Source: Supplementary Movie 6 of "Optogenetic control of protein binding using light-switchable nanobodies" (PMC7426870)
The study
The authors insert the blue-light-sensitive AsLOV2 domain into nanobodies (small antibody-derived binding proteins) to make "OptoNBs", and test whether blue light alters their binding to target proteins, in cells and with purified proteins.

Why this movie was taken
It is a test with purified proteins on a surface; there are no cells. The round object is one nickel-NTA agarose bead. Its surface carries His-tagged LaM8-AK74, an anti-mCherry OptoNB, mixed with His-tagged GFP, which serves as a blocking agent (5%:95% in the movie description; the matching figure legend gives a 1:200 ratio). The bead sits in 1 µM soluble, untagged mCherry. The greyscale image is confocal mCherry fluorescence, so brightness reports where mCherry is. A 450 nm LED is switched on and off; a blue box in the lower-left corner marks when it is on. 20X air objective, one frame every 30 s for about 80 min; timer hh:mm; scale bar 50 µm.

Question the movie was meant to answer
Does mCherry signal at the bead surface change when blue light is switched on or off, and if so in which direction, how fast and how repeatably?

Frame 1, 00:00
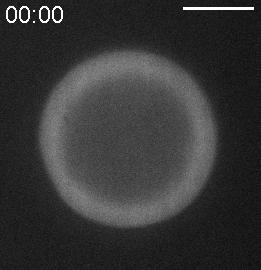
The bead is a porous agarose sphere whose nickel groups hold His-tagged proteins: sparse LaM8-AK74 among much more His-tagged GFP. GFP fills most nickel sites, keeping the nanobody dilute and presumably limiting nonspecific sticking and repeated recapture of mCherry. Only mCherry is free to come and go, so rim brightness reports how much is held there, set by the balance of binding and release against the 1 µM pool.

From other work, blue light makes the flavin in AsLOV2 bond to a cysteine, which loosens the C-terminal Jα helix; in darkness the bond breaks with a time constant of about 55 s (PMC3867380) and the helix redocks. The experiment asks whether that motion reaches the nanobody's binding face, altering its hold on mCherry, and in which direction.

The system is now in the dark, as no blue box is shown. LaM8-AK74 apparently already binds mCherry, because the rim is clearly brighter than the surrounding solution and fairly even all around. The bright band is about 18 µm deep on a bead about 125 µm across, so nanobody probably occupies an outer shell of the gel. The dimmer core is still more than twice as bright as the solution; it may hold some mCherry or include out-of-focus light from the shell. One frame cannot show whether binding has reached equilibrium.

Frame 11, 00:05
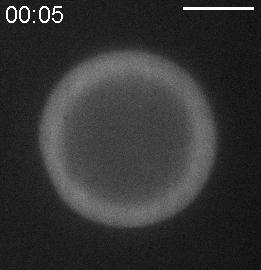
The bead holds a steady amount of mCherry through five minutes of darkness. The rim stays as bright relative to the solution as at the start, with no drift beyond frame-to-frame noise and no blue box. LaM8-AK74 has therefore probably come close to its dark-state balance. Individual mCherry molecules may still leave and be replaced from the 1 µM pool, but such one-for-one exchange would be invisible here. Very slow binding could also look flat over this time.

The inner edge of the bright shell does not advance toward the core. Free mCherry should cross agarose of this size within minutes, so a stationary edge favours the earlier idea that the nanobody itself is confined to the outer gel, although a strongly binding-slowed front is not excluded.

Repeated imaging also causes no obvious bleaching or loss of mCherry, giving a stable baseline against which to judge the first blue-light pulse.

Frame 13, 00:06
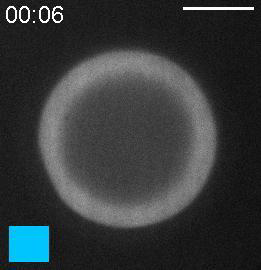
LaM8-AK74 appears to hold more mCherry once lit. The LED comes on between these frames, and the rim brightens slightly in the first lit frame (about 7%) and clearly by the next (about 20%), equally all around the bead. The gain is confined to where the nanobody sits, as expected if its binding balance shifts toward capture from the 1 µM pool. Faster binding, slower release, or previously inactive nanobody becoming competent could each do this.

The solution and the core dim slightly as the rim brightens, by roughly 7% and 3%. The nanobody is probably drawing free mCherry out of both faster than diffusion replaces it. A fall in illumination could also dim them, so later frames must test this.

AsLOV2 photoactivation typically takes seconds or less under strong light, so the stepwise rise probably reflects mCherry diffusing in and binding. The gain is strongest toward the outer edge of the shell, where fresh mCherry arrives first.

Because GFP also coats the bead, LED-excited GFP leaking into the mCherry channel could brighten the rim too. That should jump at once rather than build, which argues against it, but two lit frames cannot settle this.

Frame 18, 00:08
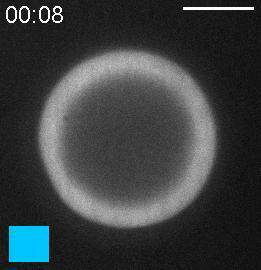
LaM8-AK74 keeps gaining mCherry for as long as the light stays on. The rim brightens step by step over these two and a half minutes, all around the bead, to nearly one and a half times its dark level. The later steps are smaller, but no plateau is clear yet.

The core dims further, to about 7% below its dark level, before starting to recover, and the solution stays about 9% below its own. As the shell is brightening, out-of-focus shell light cannot be the main source of core signal. More likely the core holds mCherry that exchanges with the free pool, and the shell's strong uptake is draining that pool inside and outside the bead.

The gradual climb weakens the GFP-leakage explanation, because a constant LED should add a roughly constant offset, though a small immediate contribution remains possible. Free mCherry could cross an 18 µm shell in seconds, so minutes of filling probably reflect slow association, repeated capture delaying its passage through the gel, or both.

The outer shell fills ahead of the inner shell, as recapture would predict. The inner boundary of the bright shell stays put, so existing nanobody sites are probably becoming more occupied from the outside inward.

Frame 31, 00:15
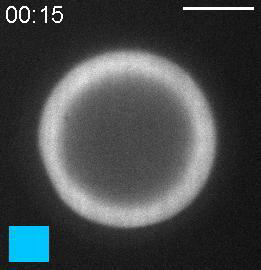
LaM8-AK74 goes on accumulating mCherry through nearly ten minutes of light, but the gain is slowing. The rim climbs from about 1.5 to 1.7 times its dark level, at well under half the rate of the previous interval. With uptake slower, the solution recovers most of its earlier dip, which fits a pool that was being drained faster than diffusion refilled it.

A climb lasting minutes is slow for simple binding. For the parent LaM8, other work measured association above 9 × 10⁴ per molar per second (PMC10138814), so at 1 µM it should settle within about ten seconds, although the LOV insertion may change this. Recapture in the gel, transport to the bead, or slow conversion of some nanobody to a competent form could each stretch the climb out.

The core has turned from loss to gain and is now about an eighth brighter than in the dark. Its delay behind the shell argues against out-of-focus light as the main cause. Probably the outer nanobody intercepts incoming mCherry first, and the core, perhaps through sparse sites of its own, fills only as those outer sites near balance. Whether this gain reverses remains untested until the LED goes off.

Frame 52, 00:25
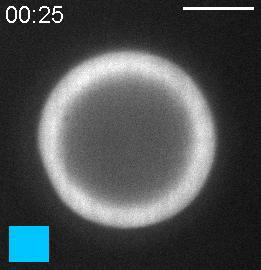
LaM8-AK74 is still taking up mCherry after nearly twenty minutes of continuous light. The rim brightens by about 11% over these ten minutes, all around the bead, while the solution only returns to its original dark level, so a general rise in detector signal is unlikely to explain it. Uptake is slower than in the first minutes of light, but no clear plateau has appeared.

Such a long tail fits poorly with simple one-step binding at 1 µM. Slow release cannot explain it, because release only adds to the rate of approach to balance. More likely, recapture slows mCherry's passage through the nanobody-rich gel, or some nanobody becomes competent slowly.

The core now brightens proportionally more than the rim, by about 15%. Filling therefore proceeds from outside to inside, even though the shell's inner boundary does not move. That order favours slow passage through capturing sites over out-of-focus shell light, which should rise in step with the rim. Slow light-independent accumulation could contribute too; the flat dark baseline argues against it, but was short.

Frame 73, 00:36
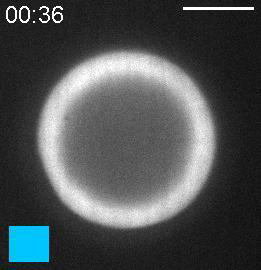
LaM8-AK74 is now close to its lit balance, holding its extra mCherry through about thirty minutes of continuous blue light. The rim and core each brighten by only about 4–5% over these eleven minutes, a slow but real gain that exceeds frame-to-frame variation, while the solution hardly changes. Few rim points reach the top of the display range, so clipping hides little.

Keeping this state takes continuous excitation. Each lit AsLOV2 should relax within about a minute, so the LED probably re-excites molecules as fast as they revert, holding a steady lit fraction. The lack of any decline suggests that neither the LOV domain nor the bound mCherry is being badly damaged by light, although exchange with the 1 µM pool could replace bleached mCherry.

The shell's inner boundary has still not moved, which supports nanobody concentrated in the outer gel. The core's late, slow filling suggests that some mCherry also reaches sites deeper in. Reversibility remains untested.

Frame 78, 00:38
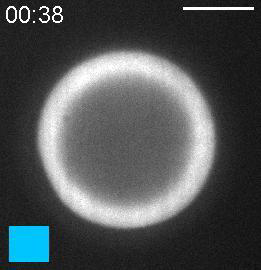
LaM8-AK74 holds its lit-state load of mCherry nearly steady over these two and a half minutes. With the LED still on, the rim, core and solution brighten together by only 2–4%; because the solution shares the change, most of it probably comes from detection rather than new binding. The shell's inner edge stays put. This supports the view that capture and release are now nearly matched, although so short a window could miss the slow creep seen earlier.

A plateau need not mean that every nanobody is occupied. At a fixed 1 µM mCherry, it probably reflects the average affinity of a mixed population, some LOV domains lit and others momentarily reverted, so rim brightness alone cannot give the affinity of the fully lit form.

The steady level does give a clean reference for the LED going off: if light is what sustains the extra binding, mCherry should then leave the rim.

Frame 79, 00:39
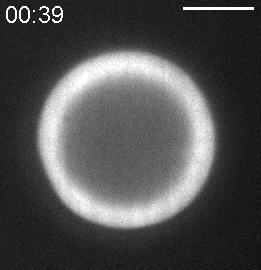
LaM8-AK74 has just been returned to darkness and still holds essentially all of the mCherry it gained in the light. The LED goes off between these frames, yet the rim stays as bright as before to within frame-to-frame noise, and the core and solution are also nearly unchanged.

The lack of an immediate drop is informative. GFP leakage or any other signal produced directly by the LED should vanish with the light, so it contributes little, and the extra rim signal is very probably real bound mCherry.

A lag is expected if light sustains the binding. The LOV domains have been dark for about half a minute at most, so many may not yet have reverted. Even reverted nanobody must then release its mCherry, which can be recaptured before escaping the gel. One early dark frame therefore cannot tell slow reversal from none.

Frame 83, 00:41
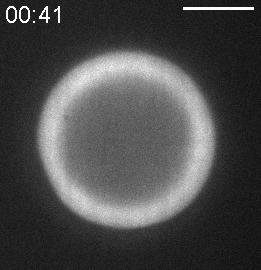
LaM8-AK74 is now losing mCherry in the dark. The rim dims steadily all around the bead over these two minutes, giving up almost a third of what it gained in light. The bead keeps its size and sharpness, so loss of focus is unlikely. Bleaching also fits poorly, because the signal held steady under the same imaging until the LED went off.

Reversal is the first direct support for light sustaining the extra binding. As LOV domains relax, the nanobody probably returns to its weaker dark-state hold, so release outpaces capture. The brief lag followed by gradual decline fits LOV reversion, then unbinding and escape through the gel, but does not show which is slowest.

The outer shell empties first, as expected where released mCherry escapes most easily. After a one-frame dip shared by the whole field, the core and solution brighten a little as the rim fades, the reverse of their dimming when the light came on. Released mCherry is probably spreading both inward and outward and raising the free pool, which neither bleaching nor an illumination change would do. Whether the rim returns fully to the original dark level is still open.

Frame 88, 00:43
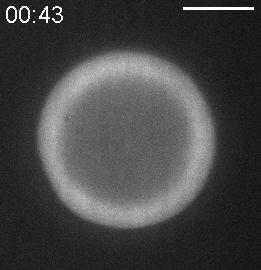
LaM8-AK74 keeps releasing mCherry in the dark, with no sign yet of a new balance. The rim dims progressively all around the bead over these two and a half minutes and has now lost more than half of its light-driven gain, with the outer shell ahead of the inner shell. The solution is a few per cent brighter than at the start of this interval, as expected if mCherry leaves the bead faster than diffusion carries it away.

Nearly five minutes have passed since the LED went off, so with LOV recovery taking a minute or so, most domains have probably reverted. Continued loss is then more likely limited by recapture on the way out of the gel, perhaps together with unbinding, than by the photoswitch itself, although slower-reverting LOV domains could contribute.

The core peaks early in this interval and remains at least as bright as when the LED went off, while the shell has lost much of its load. Out-of-focus shell light cannot behave this way, so most core signal probably comes from mCherry within the gel, either free or bound to sparse nanobody. mCherry released by the shell probably feeds the core for a few minutes before it drains.

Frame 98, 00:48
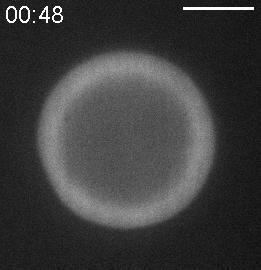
LaM8-AK74 continues to unload mCherry about nine minutes after the LED went off. The rim dims substantially all around the bead over these five minutes and has lost about four fifths of its gain, while the solution starts to fall back from its temporary rise. The steps are smaller toward the end, so the nanobody may be approaching its dark balance, but a plateau is not yet established.

This release has now outlasted the usual AsLOV2 dark lifetime several-fold, which strengthens the case that the photoswitch is not the slow step. Recapture of mCherry by neighbouring nanobodies before it escapes the gel is the likelier limit. The shell fades from its outer side first without its inner boundary moving, again pointing to lower occupancy of fixed sites.

The core only now begins to lose mCherry in earnest, shedding about a third of its own gain while the shell is already mostly unloaded. It is the last region to empty, as it was the last to fill, which fits mCherry having to pass outward through a shell of capturing nanobody.

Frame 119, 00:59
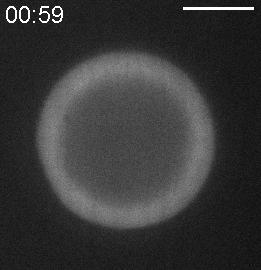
LaM8-AK74 keeps giving up mCherry, but more slowly, and after about twenty minutes of darkness it is probably nearing its dark balance. The rim dims all around the bead over these eleven minutes, with only small losses in the last few, and stands about 7% above its starting level. The solution drifts down as release slows. The rim still stands well above the solution, as expected if the dark-state nanobody retains a weaker hold.

Unbinding alone is a poor candidate for the slow step. In simple one-step binding, capture from the 1 µM pool also speeds the approach to balance, so a decline lasting many minutes would require unusually slow association as well. Loading was similarly drawn out and also ran from outside to inside, so recapture slowing mCherry's passage through the gel is the likelier common cause, although slow conversion between nanobody forms could contribute.

The core loses much of its remaining gain here but still trails the rim, as expected for mCherry draining from deep gel. Nanobody slowly detaching from nickel could also add to the loss; a second light pulse would test whether binding capacity remains.

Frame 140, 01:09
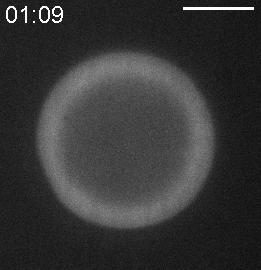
LaM8-AK74 has now nearly settled at its dark balance, about thirty minutes after the LED went off. Over these ten minutes the rim dims at most slightly, by little more than frame-to-frame noise, while the core and solution hardly change. Most of the light-gained mCherry that will leave has therefore probably gone, with capture from the 1 µM pool again nearly matching release.

The rim remains well above the solution, so the dark nanobody still appears to hold mCherry: light seems to tune its grip rather than switch it fully on or off. Some of this signal could be nonspecific retention by the bead, which a nanobody-free control would reveal.

The levelling off also argues against rapid, ongoing detachment of nanobody from nickel or steady bleaching, either of which should keep lowering the rim, although slow loss could be hidden in the noise. Repeatability still depends on a second light pulse.

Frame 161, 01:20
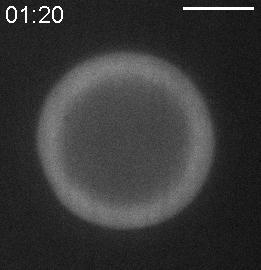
LaM8-AK74 now holds a steady amount of mCherry in the dark, about forty minutes after the LED went off. Over these eleven minutes the rim, core and solution vary only by frame-to-frame noise, so the small decline suspected in the last note has effectively ended. Capture from the 1 µM pool probably matches release again. The plateau further weakens continuing bleaching or nanobody detachment as explanations for the earlier dimming, although losses that occurred earlier and then stopped would not show here.

With the recording near its planned end, this bead has shown one full cycle: mCherry builds up in light and leaves in darkness, each over tens of minutes. Light therefore most likely strengthens the nanobody's hold, but without a second pulse, repeatability is untested here. I was too quick to say that light only tunes the grip: rim brightness reports occupancy, plus any nonspecific signal, so it cannot give the size of the affinity change.

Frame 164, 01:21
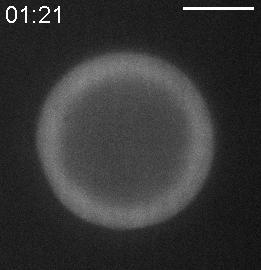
LaM8-AK74 stays at its dark balance, with no measurable gain or loss of mCherry over this minute or so. The blue box is still absent, and the rim, core and solution differ only by frame-to-frame noise. Capture from the 1 µM pool therefore probably still matches release, with individual mCherry molecules exchanging unseen.

This short window adds little beyond confirming that the bead is steady in the dark. It also leaves the slow step unresolved: recapture in the gel and slow conversion between nanobody forms would look the same once settled. If a further light pulse followed, renewed loading from this level would show that the nanobody is still on the bead and still switchable, while a weaker response would point to detachment or damage.

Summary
Sparse LaM8-AK74, held on nickel among GFP blocker, exchanges mCherry with a 1 µM pool, so rim brightness reports occupancy. In darkness (00:00–00:05) the nanobody apparently held a steady, modest load. The LED came on just before 00:06, and mCherry built up all around the rim, quickly at first and then more slowly, roughly doubling its brightness by 00:36. The LED went off just before 00:39. The rim held its signal briefly, then lost about four fifths of its gain by 00:48 and was nearly settled by 01:09, within about 3% of its starting level. Filling and emptying both ran from the outer shell inward, with the core last. During the fastest uptake the core and nearby solution dimmed by up to 7–9%; during the fastest release both brightened. Free mCherry was therefore probably drawn down and then replenished by the shell. Lit AsLOV2 therefore probably strengthens the nanobody's hold, and dark reversion weakens it. Each transition far outlasts the 55 s LOV time constant known from other work (PMC3867380), so recapture in the gel probably sets much of the pace, with slow conversion between nanobody forms still possible. The return to near baseline argues against lasting bleaching, damage or nanobody loss.

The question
Yes: mCherry at the bead surface rises in blue light and falls in darkness. Frames 00:00, 00:15 and 00:39 show the rise; 00:39, 00:48 and 01:21 show the fall. Direction is clear. Change begins within about a minute of each switch. Half of it takes about four minutes either way, and nine tenths takes about twenty minutes in light and about fourteen in darkness. These are bead-level times, not molecular rate constants; clipping touches only a few per cent of the rim near the peak, so it matters little. Repeatability is untested beyond reversal, because one bead went through one light pulse. The movie therefore answers the question partly: direction and reversibility clearly, bead-level speed well, repeatability not at all. A light-insensitive nanobody control is also absent.

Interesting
1. The core moves against the shell at each switch and then lags it. It dims as the shell first loads, is half filled only about 13 minutes into light, and brightens for a few minutes after the LED goes off. At 00:48 the rim is dimmer than at 00:15, yet the core is brighter. Out-of-focus shell light cannot do this; mCherry in the core probably exchanges with a free pool that the shell drains and refills. Sure of the timing, moderately sure of the cause. Test: vary the mCherry concentration, and bleach a spot in the core to follow its exchange.

2. Bead occupancy responds far more slowly than LOV switching should. In the paper's companion movie of another OptoNB, LaM8-GG15, on a similar bead with far sparser nanobody and 2 µM mCherry, the rim makes most of its change within a minute or two of each switch, in the opposite direction: less mCherry in light. A bead can therefore respond quickly, which fits recapture by denser AK74, though the two nanobodies differ. Sure of the slowness, moderately sure of recapture. Test: vary AK74 density on the bead, and compare with kinetics in solution.

3. The rim stays well above the solution in darkness. This could be residual dark binding, a nanobody fraction that does not switch, or nonspecific retention. Sure of the signal, unsure of its source. Test: GFP-only beads, a light-dead LOV mutant and mCherry titration in darkness.

